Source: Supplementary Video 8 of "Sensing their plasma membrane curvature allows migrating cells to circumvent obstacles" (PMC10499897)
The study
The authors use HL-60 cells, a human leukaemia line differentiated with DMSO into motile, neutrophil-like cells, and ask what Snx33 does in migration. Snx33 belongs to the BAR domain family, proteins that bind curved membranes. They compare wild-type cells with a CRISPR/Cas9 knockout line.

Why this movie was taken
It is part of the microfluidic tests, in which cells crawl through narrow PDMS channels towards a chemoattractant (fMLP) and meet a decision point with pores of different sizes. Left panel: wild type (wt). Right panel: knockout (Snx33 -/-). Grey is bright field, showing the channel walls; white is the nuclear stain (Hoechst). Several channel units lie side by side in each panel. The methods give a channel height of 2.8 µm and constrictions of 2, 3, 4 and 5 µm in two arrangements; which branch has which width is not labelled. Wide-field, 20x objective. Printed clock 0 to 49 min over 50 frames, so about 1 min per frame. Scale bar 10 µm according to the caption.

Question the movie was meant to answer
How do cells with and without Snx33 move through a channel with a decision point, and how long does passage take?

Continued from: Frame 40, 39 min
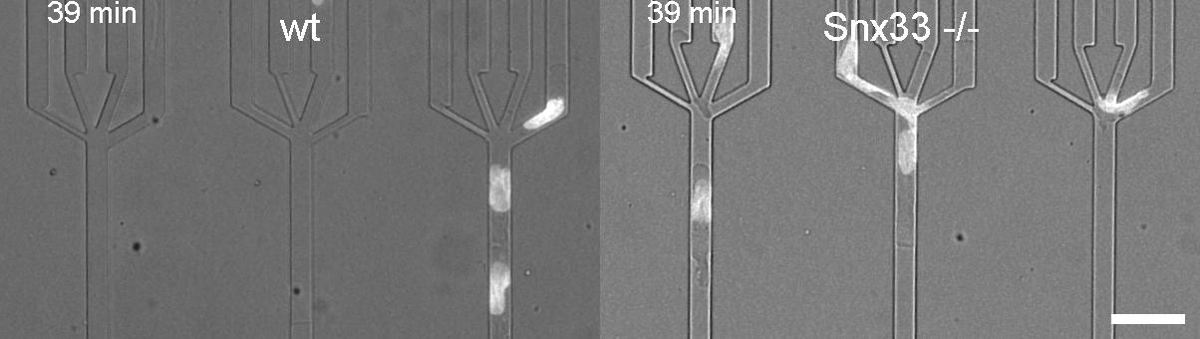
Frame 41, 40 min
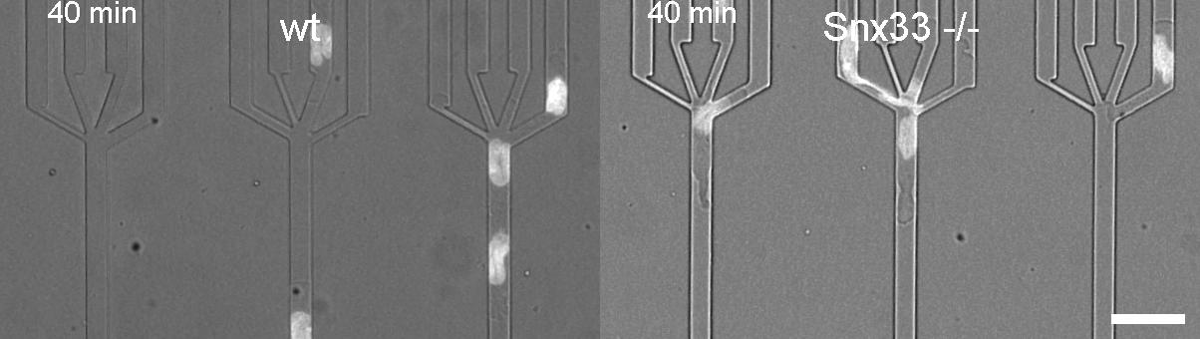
A wild-type cell now backtracks too, so reversal is not peculiar to cells lacking Snx33. Its nucleus comes down an inner exit channel from beyond the field, where only its edge showed a minute ago, while the stem below held no nucleus. Its polarity has probably flipped, as I proposed for the knockout. Another wild-type cell is entering that stem below it.

Release after commitment is fast in both genotypes. The wild-type nucleus that was bent around its corner lies, shorter and broader, in the exit channel, and the third knockout nucleus has swept from the junction and outer arm into its exit. The next wild-type nucleus reaches the fork still compact.

The knockout climber again covers about two nuclear lengths and presses its nucleus into the junction, with a long tail behind. In the formerly deadlocked unit, nuclear signal still stretches through the outer arm to the junction, touching the follower, whose nuclear rear rises only about 5 µm. Its predecessor's slow-clearing rear probably impedes it. A new nuclear lobe nevertheless points into the opposite inner arm, which the predecessor had abandoned; it is probably the follower's, already testing the free route.

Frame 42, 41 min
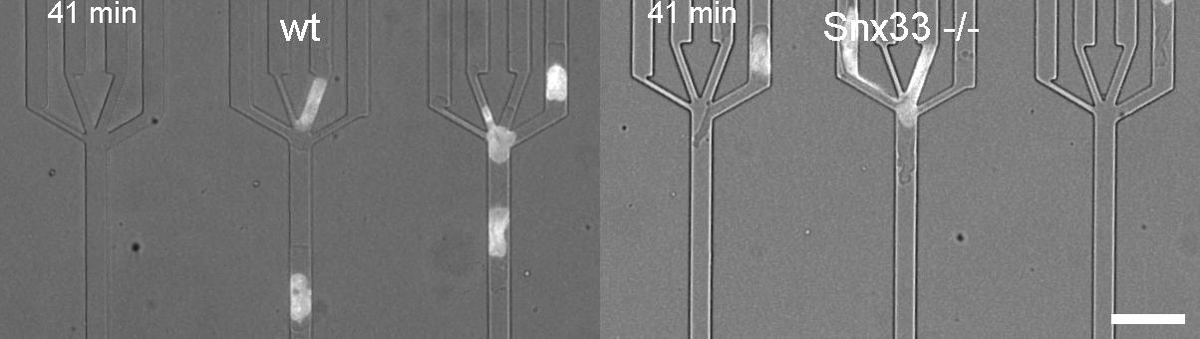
The impeded knockout cell gets past its slow predecessor by taking a different arm. Its first lobe in the opposite inner arm grows within a minute until the nucleus fills that arm, with a bulge left in the junction and a shortening tail in the stem. The block I proposed was therefore brief at most. The predecessor still trails thin nuclear signal in its outer arm, so the occupied route probably offers more resistance; the free arm is also the wider, about 5 against 4 µm. In other work, a neutrophil in one branch raises its hydraulic resistance, disturbs the gradient and biases the next cell to the other branch (PMC7220926).

Another knockout nucleus sweeps from junction to outer exit in the same minute, leaving a tail at the fork; with no rival lobe visible, commitment is fast.

The backtracking wild-type nucleus comes down into the inner arm as a rod, reaching the junction, so reversal can drive a nucleus through a constriction against the usual direction. The cell below climbs toward it but remains well separated. The neighbouring wild-type nucleus, compact a minute ago, sends a thin lobe into one inner arm and a stub toward the opposite outer arm, starting its own contest; its follower continues at about half a nuclear length.

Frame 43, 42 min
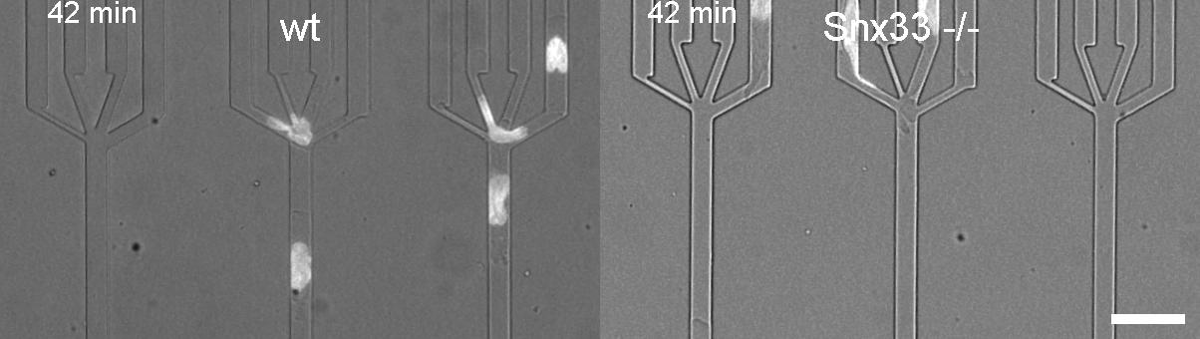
The backtracking wild-type cell is reopening its choice, as the reversing knockout did: its nucleus has left the inner arm for the junction and pushes a lobe into the opposite outer arm, with a stub beside it. Reversal followed by renewed probing thus occurs in both genotypes. The cell below climbs about two-thirds of a nuclear length and remains separated, so contact did not cause the turn.

The neighbouring wild-type nucleus clears the stem but stretches between an inner and an outer arm, both lobes longer. A cytoplasmic front in the other inner arm has drawn back toward the junction, so a rival probably can lose before the nucleus enters its arm.

The impeded knockout nucleus is already in its inner exit, about three minutes after reaching the fork. Its nuclear signal was also long, so size alone poorly explains its predecessor's deadlock. That predecessor's tapered nuclear rear has finally left the junction but still trails in the outer arm.

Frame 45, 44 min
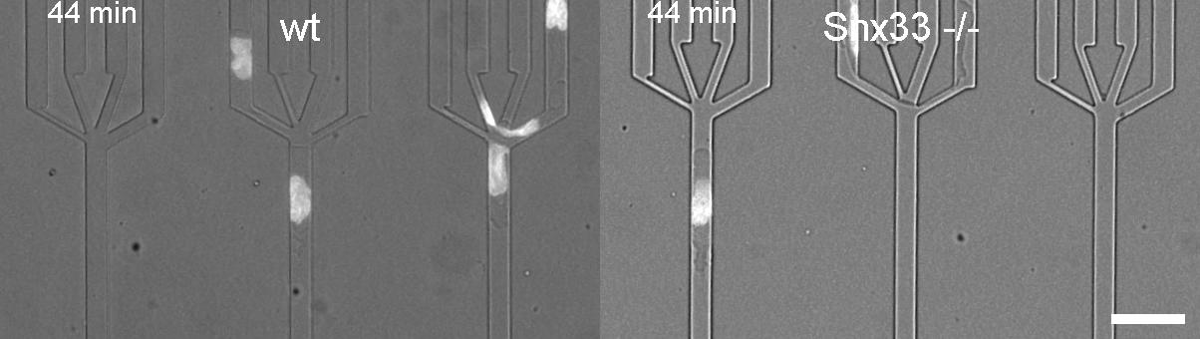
Reversal does not trap the wild-type cell that backtracked. Its nucleus leaves the junction and bends around the outer arm's corner by 43 min, then broadens, still waisted, in that exit by 44 min. Like the reversing knockout, it ends on a new route, so retreat can work as a second search. The cell below keeps climbing about two-thirds of a nuclear length per minute, its cytoplasmic front just reaching the vacated fork.

The other wild-type cell still has rival fronts. Its nucleus has thinned into a strap between the inner and outer arms, the outer lobe lengthening with cytoplasm ahead of it, while the inner lobe persists. Its follower slows as it closes on the junction, probably impeded by the occupied fork.

A new knockout cell climbs about one and a half nuclear lengths per minute in an empty stem, cytoplasm leading, so propulsion is intact. The formerly deadlocked knockout's tapered nucleus has cleared the arm, some six minutes after starting around the corner, showing how slow its release was.

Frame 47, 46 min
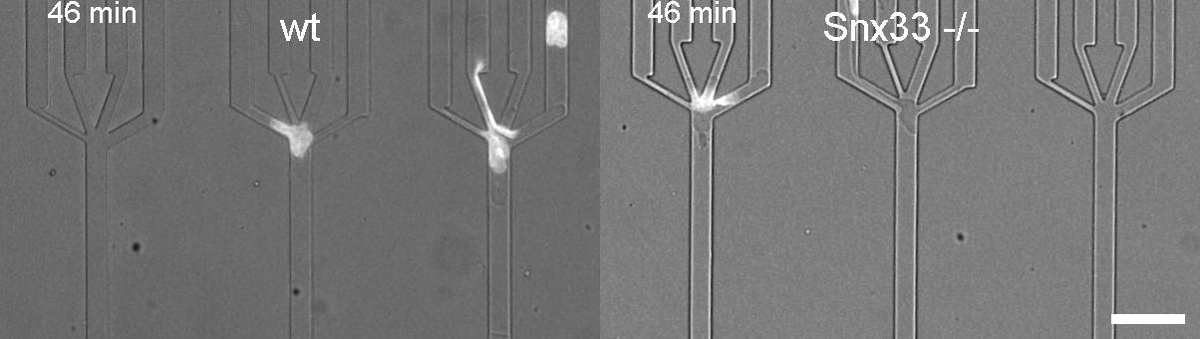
The strap-like wild-type nucleus is letting its losing front go, and the winner is not the one I thought was gaining at 44 min. Its inner lobe now reaches through the whole inner arm and hooks into the exit, while the outer lobe has shortened. A rounded cytoplasmic edge in the outer exit, probably its rival front, draws back over both minutes, so front retraction seems to lead and the nucleus to follow. Its follower is jammed below, the nucleus shorter and compressed at the junction.

The other wild-type climber reaches its fork and sends a nuclear lobe into the outer arm its predecessor took. A wild-type nucleus in an outer exit drifts back slowly, perhaps starting another reversal.

The knockout climber arrives at about one nuclear length per minute and spreads immediately, its largest lobe in an outer arm and cytoplasmic fronts in several arms. In the neighbouring knockout unit, a nucleus-free bulge dips from the junction into the stem, probably a backward protrusion of uncertain origin.

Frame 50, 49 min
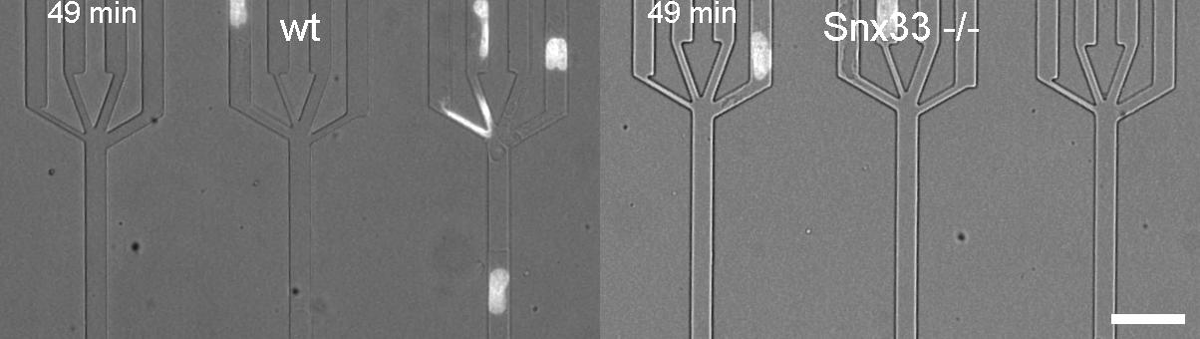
Resolving rival fronts again sets the pace. The strap-like wild-type nucleus loses its outer lobe by 47 min and clears its inner arm by 49 min, confirming the winner. Its follower begins threading an outer arm before the route is clear, so the jam was only partial. By 49 min its nucleus is a thin V across that arm, the narrowest at about 2 µm, and the predecessor's 3 µm arm, with a nucleus-free rear still at the junction. Another wild-type nucleus is bending from its arm into the outer exit by 47 min and wholly through by 48. A further wild-type cell climbs the crowded stem.

The knockout at its fork still spans opposing arms at 47 min, then becomes an outer-arm rod and broadens in the exit by 49 min.

In the neighbouring knockout unit, a nucleus appears at 47 min in the inner exit channel, where none was visible a minute before, and comes down to the mouth of the 2 µm arm just as the nucleus-free bulge below lengthens. The bulge is gone by 49 min, while the nucleus never enters the arm. This is probably a failed reversal: cytoplasm passed the narrowest pore but the nucleus could not follow. The bulge's link to that nucleus is inferred. The drifting wild-type nucleus also slows without entering its arm.

The movie ends with competition, reversal and rapid release in both genotypes; the longest deadlock was a knockout, but these few cells cannot establish how Snx33 affects passage time.

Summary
Confined neutrophil-like cells of both genotypes crawl up a stem, usually one or more nuclear lengths per minute, then let several fronts compete at the fork. Probably actin drives these fronts and rear actomyosin contraction pushes the soft nucleus after the survivor. Nuclear lobes report the contest. The first knockout cell tries arms about 5 and 4 µm wide, then threads one of 3 µm by 4–6 min; wild-type nuclei also split between arms at 12–18 min. Once one lobe remains, the nucleus can narrow to a rod, pass and re-expand within about a minute or two. Balanced fronts are slower: a knockout with a long nuclear signal reaches its fork at 25 min, spans three arms until 36 min with its lobes seesawing, and breaks free around 38 min, its nuclear rear clearing the arm only by 44 min. A knockout (36–39 min) and a wild-type cell (40–44 min) back out, probe again and leave by new routes; another knockout nucleus comes down to a 2 µm arm at 47 min and stops. At 49 min, a wild-type follower is still split between two arms.

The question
The movie answers this partly. It shows how cells pass: both genotypes climb, probe several arms, withdraw losing lobes and squeeze the nucleus through (12–18, 22–24, 27–32 min). Arm widths fit 2, 3, 4 and 5 µm, in the same layouts for both genotypes. Most completed passages use the 4 or 5 µm arms (12 of 14 wild type, 11 of 13 knockout), a few the 3 µm arm, and no nucleus is seen to complete the 2 µm arm. Knockouts take the widest more often (9 of 13 against 5 of 14), too few to be conclusive. Passage time shows no clear difference: from fork to exit the median is about four minutes in 13 wild-type cells and three in 12 knockouts. The slowest wild-type cell takes about nine minutes (40–49 min); the slowest knockout takes about 13 to break free and 19 to clear its arm (25–44 min). That outlier hints at slower resolution without Snx33. Size alone does not explain it: similarly long nuclear signals passed in about six minutes (wild type, 12–18 min) and four (knockout, 38–42 min). Knockouts climb somewhat faster in uncrowded stems, about 25 against 20 µm per minute on the arm-width calibration, but cells are few and the authors' straight-channel movie shows no such gap.

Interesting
First, commitment is reversible: nuclei re-cross a constriction and choose another arm (36–39, 40–44 min), both moving from a 5 to a 4 µm arm. Polarity may flip when forward resistance rises or the gradient is weak. I am confident of the reversals, not the cause. Imaging an actin reporter with fluorescent tracer in the gradient, and varying fMLP steepness, would test it.

Second, cytoplasmic fronts sometimes retract before, or without, a nuclear lobe following (wild type 42 and 46 min), suggesting fronts decide and the nucleus follows, unless the pore is too small, as perhaps in the knockout stopped at a 2 µm arm (47–49 min). I am moderately sure, because bright-field edges are faint. In published work, HL-60 cells commit to one front late and stretching weakens the rivals (PMC10150694). Co-imaging membrane, actin and myosin, with local optogenetic Rac activation, would test the order.

Third, followers often take another arm when a predecessor has just used one (knockout 40–42 min). Six of eight followers arriving within about a minute did so, which with four arms is close to chance. Neutrophil pairs alternate branches elsewhere, through hydraulic resistance and disturbed gradients (PMC7220926). My confidence for this movie is low: another wild-type follower also entered its predecessor's arm (49 min). Plugging chosen arms with beads, and comparing isolated with paired cells, would separate these explanations.

